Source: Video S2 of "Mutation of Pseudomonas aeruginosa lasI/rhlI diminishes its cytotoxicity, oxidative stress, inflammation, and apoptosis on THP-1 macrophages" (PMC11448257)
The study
The authors delete the quorum-sensing signal synthase genes lasI, or lasI and rhlI, in Pseudomonas aeruginosa PAO1, put them back on a plasmid, and compare the strains in virulence traits, including motility, and in their effects on human THP-1 macrophages.

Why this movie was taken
It is one of five matching movies of bacteria in LB liquid medium (PAO1, two mutants, two complemented strains). This one is the ΔlasI mutant, with lasI replaced by a gentamicin-resistance cassette. Imaging was by inverted microscope with a 60x phase contrast objective; no fluorescent label is described, so the green is probably display colour. Imaris tracked the bacteria automatically in 2D. Coloured lines are trajectories, coloured by time (bar at lower right, blue early to red late). Magenta circles are not explained; they probably mark the spots detected in the current frame. Single panel, 51 frames, 0.153 s apart, about 7.8 s. Scale bar 15 µm.

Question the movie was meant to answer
How do ΔlasI bacteria move in liquid medium, in speed, path shape and displacement, for comparison with the other strains?

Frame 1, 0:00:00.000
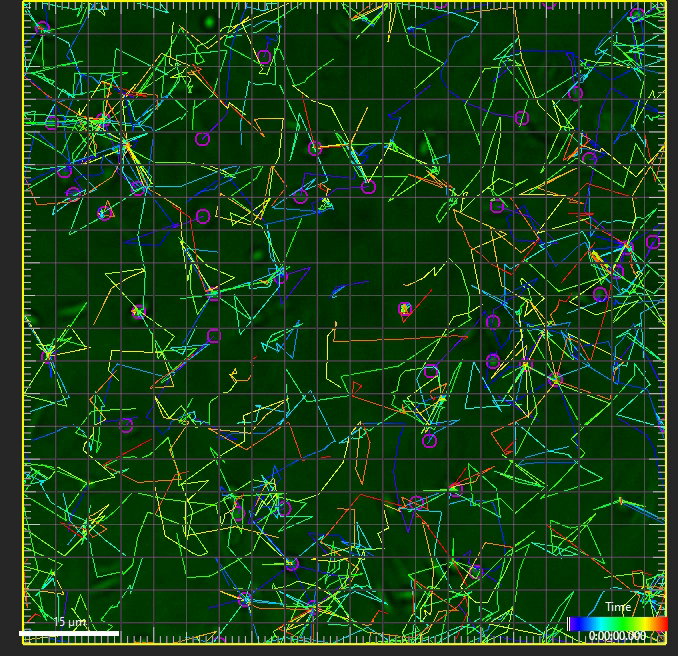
These are *Pseudomonas aeruginosa* rods suspended in LB. Each normally swims with a single polar flagellum, whose rotary motor is driven by ions flowing into the cell. In other work, motor reversals swap forward and backward swimming and turn the path by about 166° on average, whereas brief pauses mostly leave the heading unchanged (PMC4817248). LasI makes the signal 3-oxo-C12-homoserine lactone, which activates LasR and, through it, much of the quorum-sensing network. ΔlasI cells cannot make this signal but should keep their flagellar genes, so the movie asks whether losing it alters swimming. Seconds are too short for new gene regulation, so any difference would reflect the state in which the cells were grown.

About forty spots are marked at time zero, and cells lie at different heights, some sharp and others blurred. The tracks already span the whole recording, so they preview later motion rather than history. Many show steps of several micrometres per 0.15 s, meaning tens of micrometres per second, which fits flagellar swimming and is far beyond diffusion. Some marks, however, sit where no cell body can be seen. The tight knot of positions near the centre is probably not a bacterium: the same faint spot lies at the same place in the movies of all five strains, as does a second toward the left side, so both are probably dirt in the optics. Star-shaped tracks and the longest straight jumps, near 20 µm, may be identity swaps, so sharp turns are not yet proof of reversals.

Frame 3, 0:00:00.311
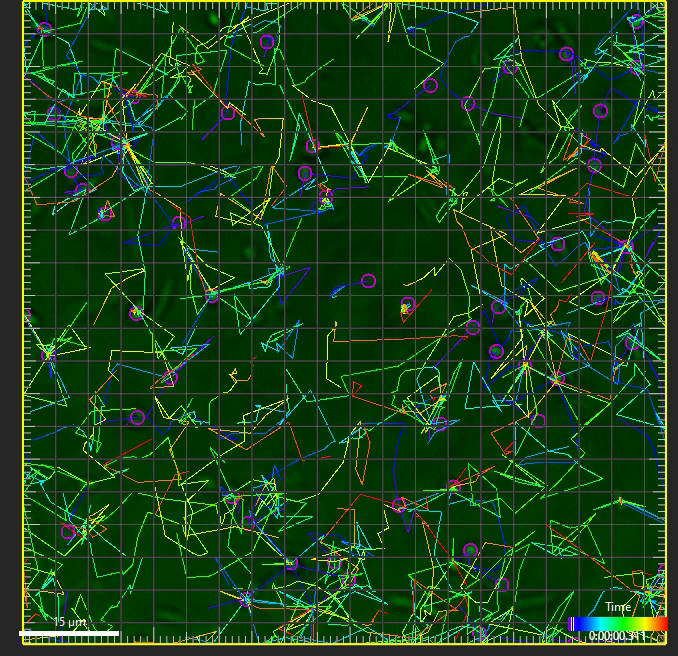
The ΔlasI cells separate into vigorous swimmers and cells that stay put, so losing LasI has not switched off the flagellar motor. Right of and above the centre, one visible cell swims at about 35 µm/s and veers only modestly; such a smooth run suggests the flagellum kept turning in one direction. Toward the upper right, another drops from about 30 to 9 µm/s with its body still in view. Because the body does not fade, a motor pause or contact with the glass explains this better than an exit from focus. A third track in the upper right half curves gently at about 26 µm/s, but no body can be made out under its marks, so it may not be a cell.

Several other cells barely shift, some at the hubs of the star-shaped tracks. They are probably stuck to the glass or have idle motors. This supports the swap explanation, because the tracker could exchange a stationary cell with a passing swimmer. Such mixed tracks could distort average speed and displacement.

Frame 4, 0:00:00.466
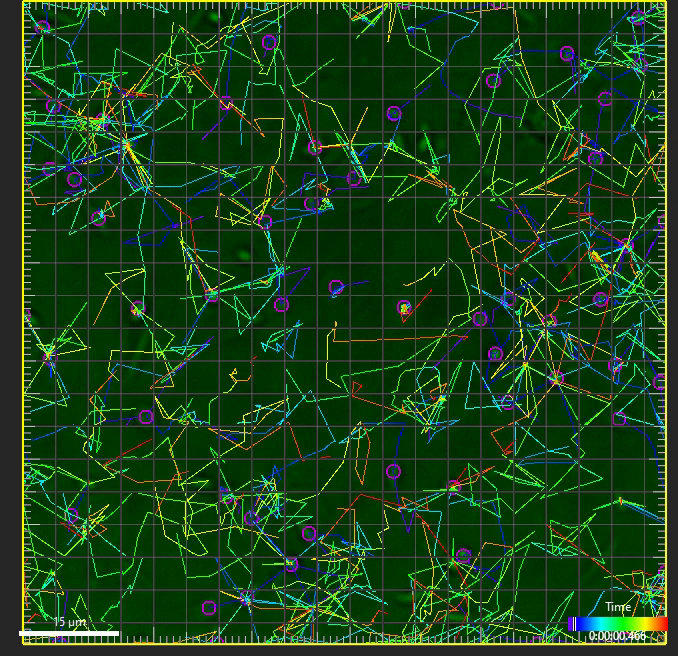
The ΔlasI swimmers stay in different states: within one 0.155 s step one runs on while another has stopped. The swimmer below the centre continues nearly straight, covering about 5 µm (33 µm/s), consistent with a flagellum turning steadily in one direction. Toward the upper right, the cell that had been slowing now holds its place with its body still visible. This favours a halted motor or contact with the glass over an escape from focus.

Two other apparent runs are weaker evidence. Near the centre, a track advances at a similar speed, but no body is visible at its marks. Above it, a track turns almost at right angles and leaps about 7 µm (near 47 µm/s) from a clear cell to an empty place. The tracker has probably lost that cell and linked its track to a false spot, so neither a motor reversal nor a pause is needed to explain the turn.

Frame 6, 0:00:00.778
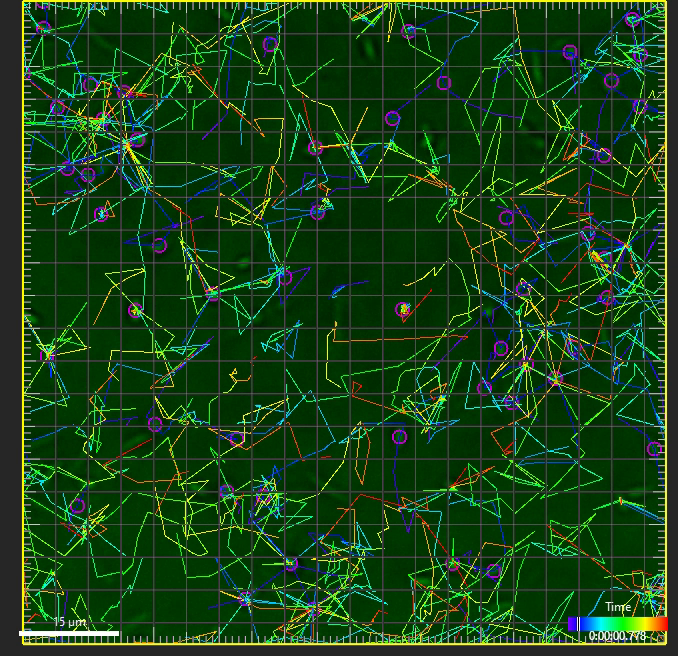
Two ΔlasI swimmers slow down without reversing, so motor output or swimming direction is changing within a few tenths of a second. The swimmer below the centre keeps its heading but falls from about 33 to 22 and then 12 µm/s. Its blurred, elongated image shrinks to a compact bright spot, as expected if it moves less during each exposure or tips end-on. Another at the right edge is last seen at about 16 µm/s; its faster first step starts where no body is visible, so its deceleration is less certain. Bacteria this small cannot coast, because viscous drag stops them almost at once. The slowing therefore probably reflects brief motor pauses averaged over each step, or cells tilting so that less of their motion lies in the focal plane.

To the left, a newly marked cell swims at about 35 µm/s in the last step, so fast propulsion continues beside the slowing cells. The upper-right cell that halted stays within about 0.5 µm for 0.3 s, which fits contact with the glass or an idle motor. The marks near the centre still show no body.

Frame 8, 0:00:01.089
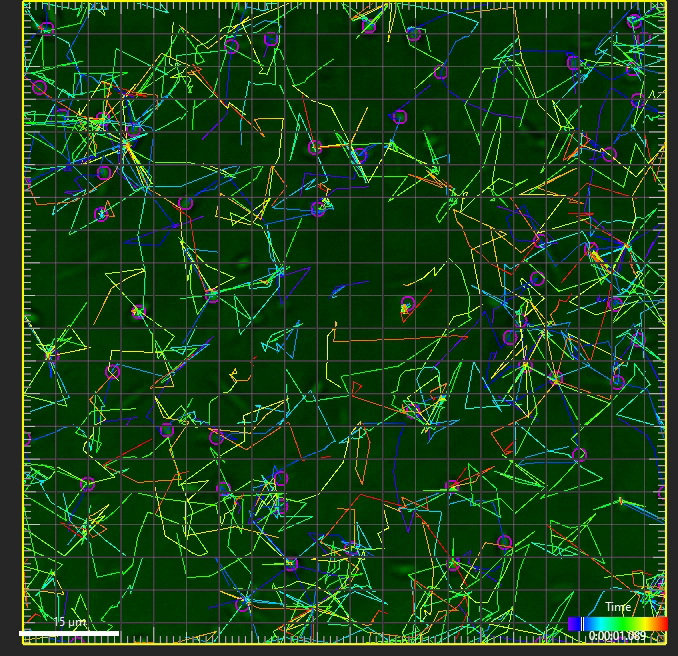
Two ΔlasI swimmers that had slowed now speed up again on nearly the same heading, so their slowing was reversible. Below the centre, one rises from about 12 to 16 µm/s. At the right edge, another rises from about 16 to 25 µm/s. This fits a brief motor pause, after which other work also finds the heading little changed (PMC4817248), or a cell levelling back into the focal plane.

Left of centre, a third swimmer holds about 24 µm/s over both steps and veers only slightly, consistent with uninterrupted rotation of its flagellum.

Two more dramatic tracks should not be read as swimming. In the lower left, a mark advances about 3.6 µm and then stops, but no body can be made out where it stops. In the right half, a track turns by about 100° while rising from about 22 to 38 µm/s, again without a clear body at its marks. They are probably false detections, so they do not show an abrupt stop or a sharp reorientation.

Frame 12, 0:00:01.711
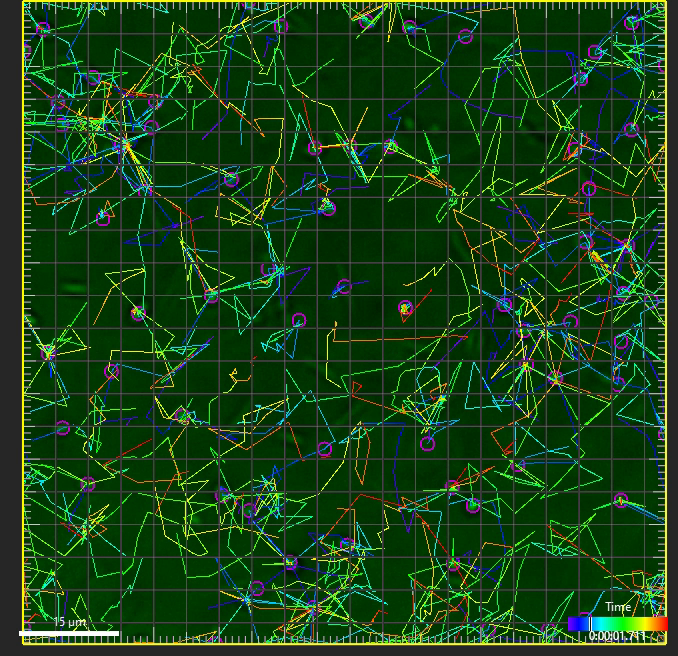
A ΔlasI cell low on the right slows in stages while curving, so one swimmer changes its propulsion within about half a second. Its steps fall from roughly 24 to 17, 16 and then 7 µm/s, and its body stays bright and compact throughout. Because it does not fade, leaving the focal plane is an unlikely cause; falling motor speed, tilt or drag near the glass are likelier. In the upper right, another visible cell creeps at about 6 to 8 µm/s over three steps, perhaps near the glass.

Right of centre, a slower cell moves about 1 µm one way, then 2.3 µm almost straight back. This fits a motor reversal, but a second swimmer's blurred body arrives beside it at the turning point, so a tracking swap could look the same.

Near the right edge, a track that runs about 9 µm while fading from 22 to 10 µm/s passes over places with no visible body for most of its length, so it is not secure evidence for a sustained run. The hub cells with clear bodies remain in place, favouring attachment or idle motors.

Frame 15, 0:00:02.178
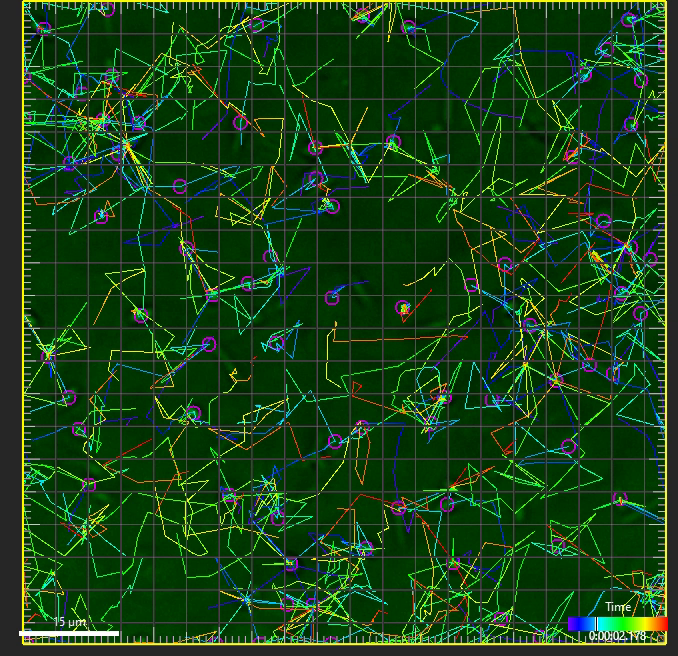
A ΔlasI cell pauses and then starts swimming again, so stillness can be a temporary motor state. Low on the right, the cell that had been slowing stays within about 1.1 µm for 0.3 s, then moves about 3.7 µm in one step (24 µm/s). Its body is clearly visible before, during and after the pause. Its motor probably stopped and restarted, or the cell briefly touched the glass.

Two other tracks suggest stronger behaviour than the image supports. In the lower right, one covers about 8 µm while rising from roughly 11 to 24 µm/s. Just right of centre, another runs about 4 µm outward and returns at the same speed (near 28 µm/s), like a motor reversal. No cell body stands out at the marked positions on either track, so both are probably false detections or links to nearby cells.

The resting cells with visible bodies keep their places, favouring attachment or idle motors.

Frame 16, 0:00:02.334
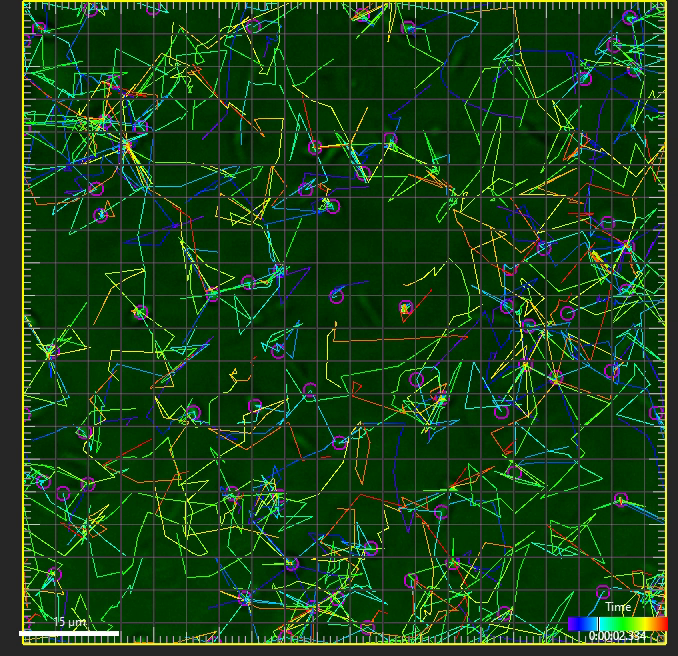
The restarted ΔlasI cell low on the right does not settle into a fast run at once: it drops from about 24 to 9 µm/s and turns by roughly 35°, its body still clear. Its motor may be stuttering, or drag near the glass may be steering it.

Stationary cells probably create some of the apparent bursts of speed. Right of centre, one track jumps about 6.4 µm (41 µm/s) from a place with no visible body onto a cell that was marked at that same spot shortly before. The resting cell was probably missed for one step and then given to another track, so this was not a fast run.

The apparent reversal just right of centre continues with another turn of about 85° and a 7 µm step (44 µm/s). Its new position also lacks a visible body, so that track cannot be used as evidence of a motor switching direction. The accelerating lower-right track ends, likewise without a body. The long-fixed hub is marked again in place, but no clear body stands out there, so it may be a fixed mark rather than a resting cell.

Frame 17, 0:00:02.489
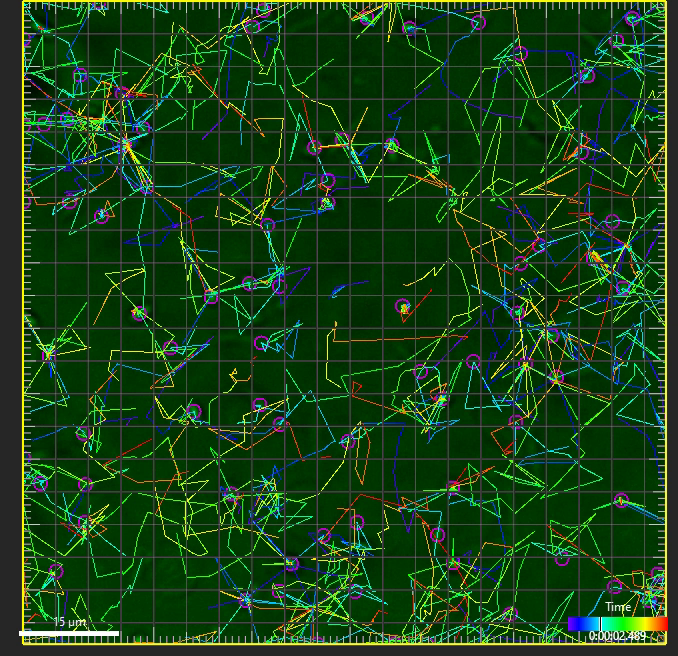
The restarted ΔlasI cell low on the right returns to swimming at about 23 µm/s, having turned by roughly 30° more. Over two steps it has therefore changed course gradually instead of doubling back, as a slow swimmer near a surface could. In the upper left, another cell covers about 4.5 µm (29 µm/s), consistent with an active flagellum.

Most resting cells stay put. Left of centre, two visible cells about 6 µm apart each shift less than 0.5 µm, yet long track lines lead to and from this place. A cell that is resting cannot have made those trips in this step, so the tracker is probably passing identities between resting cells and passing swimmers. This strengthens the swap explanation for the star-shaped hubs.

Above the centre, a marker moves about 6 µm (near 38 µm/s) along a line that its track retraces several times. It lands on the blurred body of a swimmer that crosses the line instead of following it. The marker has probably been handed to that cell, so the retraced line is poor evidence for repeated reversals.

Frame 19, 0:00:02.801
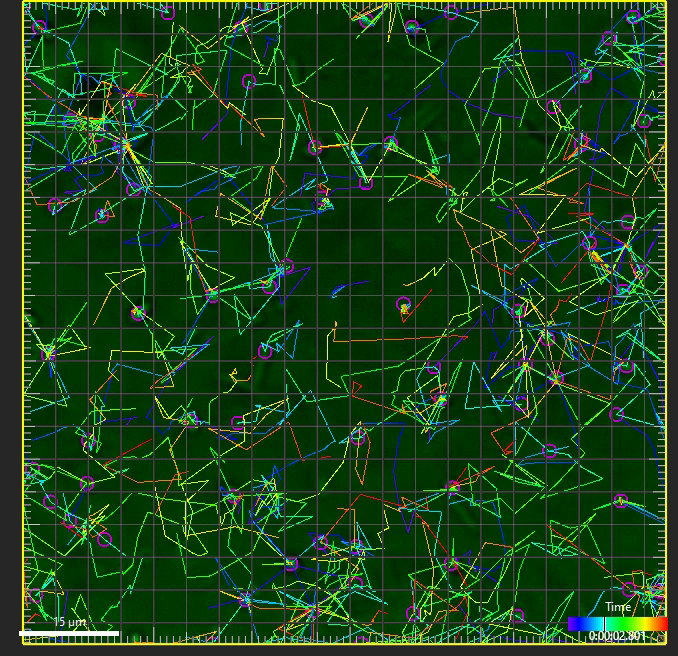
One of the two ΔlasI cells left of centre leaves its resting place. The left member stays, but its right neighbour's site becomes empty and a cell body appears about 3 µm farther right, at a place that held no resting cell before (roughly 20 µm/s). Diffusion should move a cell only about half a micrometre in this step. The cell probably made a short burst with its flagellum or broke free from weak contact with the glass. A swimmer's blurred body passes beside the new place just before, so an exchange of cells is also possible.

Low on the right, the restarted cell continues at about 18 µm/s. Above the centre, the marks heading down the retraced line show no cell body, so they do not support a swimmer reversing along it.

In the upper left, an unmarked, blurred dark body crosses between 4 and 5 µm per step, probably an out-of-focus cell or small clump that the tracker misses.

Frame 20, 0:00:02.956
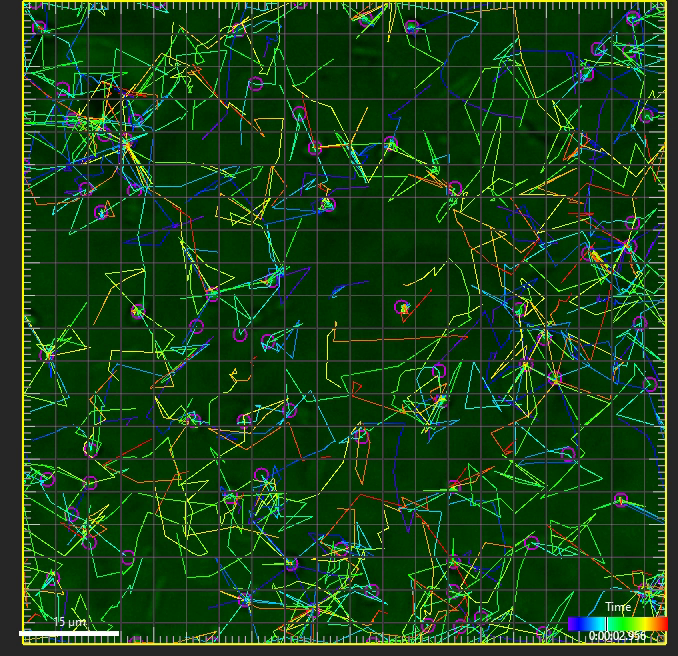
The ΔlasI cell that moved beside the left-of-centre pair has stopped again. Its body remains at the new place, shifting only about 1 µm, while its old site stays empty and the left member holds still. So this cell probably made one short move between two resting places. It may have caught on the glass again, or its motor may have gone quiet. The extra marker seen just beyond it disappears; no body lay under that marker, so it need not have been another cell.

Two markers appear below the pair, also without visible bodies. A track line from the pair to them would need a jump of at least 8 µm (over 50 µm/s), so false links are likelier than fast swimming.

A track low on the right advances about 3 µm (18 µm/s), but its body is faint. Above the centre, the retraced line loses its marker, while the two cells flanking it stay fixed, favouring attachment or idle motors.

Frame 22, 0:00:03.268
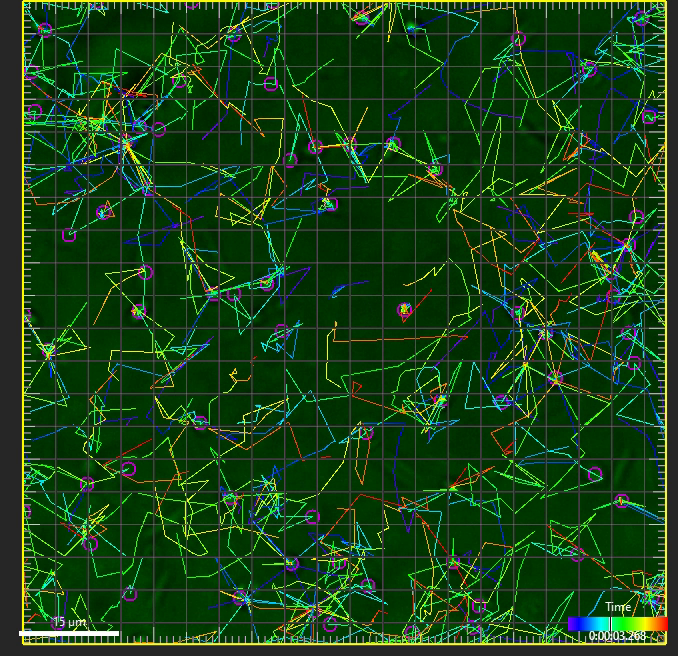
ΔlasI cells sustain directed swimming for 0.3 s, supporting a flagellum that works without LasI-made signal. Above and left of the centre, a clearly visible cell runs almost straight for about 7 µm, its steps falling only from roughly 26 to 21 µm/s. On the left, another visible swimmer covers about 5 µm in the last step (36 µm/s). Its first step appears faster, 7 µm (46 µm/s), but the track starts at a mark without a body while a blurred cell lies about 3 µm farther along the path, so the real speed was probably lower. Its onward path leads to a resting cell.

Low on the right, two tracks advance at steady speeds near 16 and 23 µm/s, but their bodies are faint or absent, so they say less about how steadily the motors run.

On the retraced line, a marker reappears at the upper end with no cell body beneath it, while both flanking cells stay fixed. It therefore does not show a swimmer returning by reversal.

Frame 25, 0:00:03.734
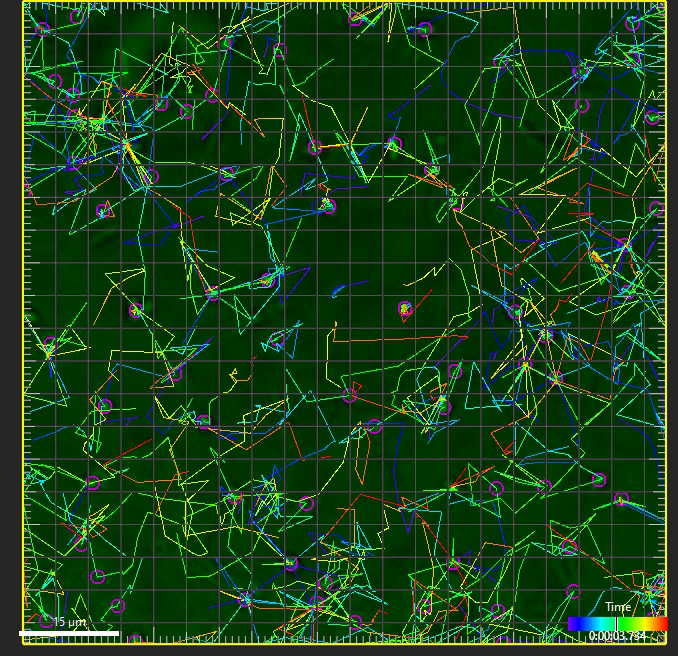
The straight ΔlasI swimmer above and left of the centre now turns back on its path, the best reversal candidate so far. In one step it moves about 5 µm in nearly the opposite direction (a turn of roughly 175°) at about 34 µm/s, with a clear body at both ends. This fits a flagellum switching its rotation, so that it pulls the cell instead of pushing it. In other work such switches turn the path by about 166° (PMC4817248). A second cell arriving at that place could look the same, because its onward path is not marked.

On the left, the fast swimmer followed earlier passes a resting cell without stopping. The two briefly share one marker, then one marker stays with the resting cell and the other continues for two nearly straight steps. All three steps are about 5 to 6 µm (32 to 37 µm/s), as expected from uninterrupted flagellar rotation, so a crowded hub can conceal a real run.

Above it, a cell becomes clearly visible and then drifts only about 1 µm. It may have just stopped, although its arrival is not clearly seen. The left-of-centre pair stays in place.

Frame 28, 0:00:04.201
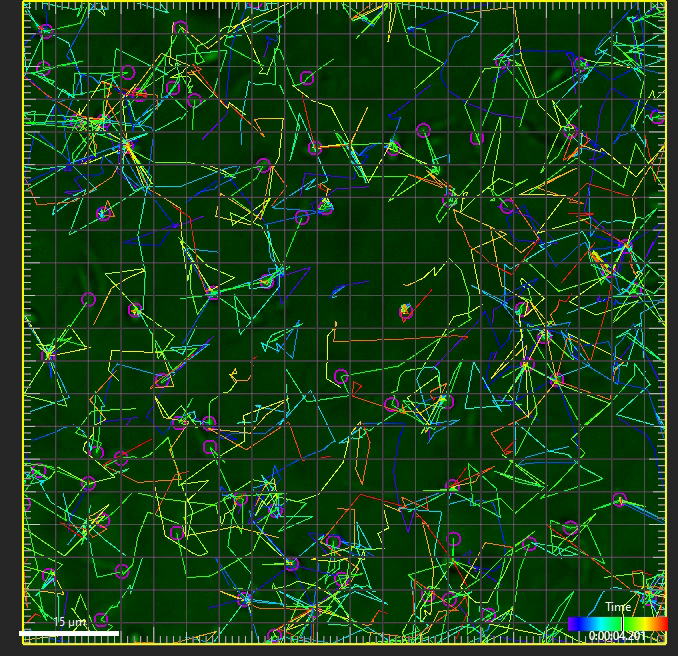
Some ΔlasI cells rest only briefly, so stillness does not always mean attachment. In the upper left, a clearly visible cell shifts less than 1 µm, then moves about 4 µm (27 µm/s) and slows to about 12 µm/s. Its body is seen at every step, so its motor probably restarted or it broke free of the glass.

Beside the left-of-centre pair, both resting cells stay marked. A further marker appears next to them and another is seen nearly 8 µm away two steps later, but no clear body lies under them, so they do not establish a separate swimmer.

At the left edge, a track leaps nearly 10 µm (over 60 µm/s) from a hub whose site remains marked. A marker just beside the hub vanishes in the same step, so the tracker probably assigned a different spot to the hub's track. Several unmarked cells nearby leave blurred streaks about 5 µm long, much longer than a resting cell. Motion during each exposure probably stretches them, so the tracker is missing some of the active swimmers.

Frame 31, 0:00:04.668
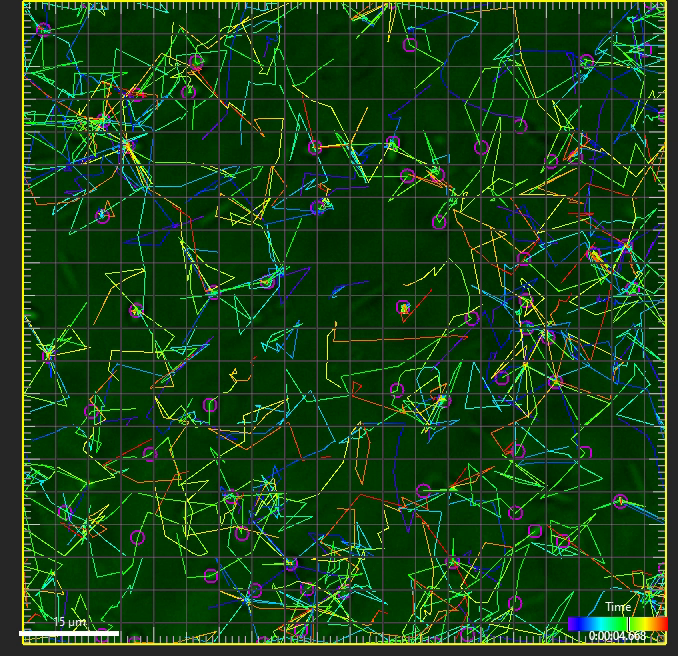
The ΔlasI cell that restarted in the upper left now turns back, another likely motor reversal. It slows to about 13 µm/s and then swims at about 31 µm/s, roughly 140 to 160° away from its outward heading, with a visible body at each mark. A slow phase followed by a near-complete return fits a flagellum switching its rotation direction. In the last frame an unmarked streak almost 7 µm long lies farther along the same path, probably the same cell blurred by its own motion.

Below the centre, a track covers about 21 µm in 0.47 s, an average of 46 µm/s. No cell body can be seen at any of its marked positions, so it cannot be taken as the fastest swimmer and is probably a chain of false detections.

Lower down, a marker seems to arrive and stop, but it returns to a cell that was already resting at that site. This was probably a brief tracking error. The long-fixed hub right of centre loses its marker, but it has no clear body, so this does not show a cell leaving.

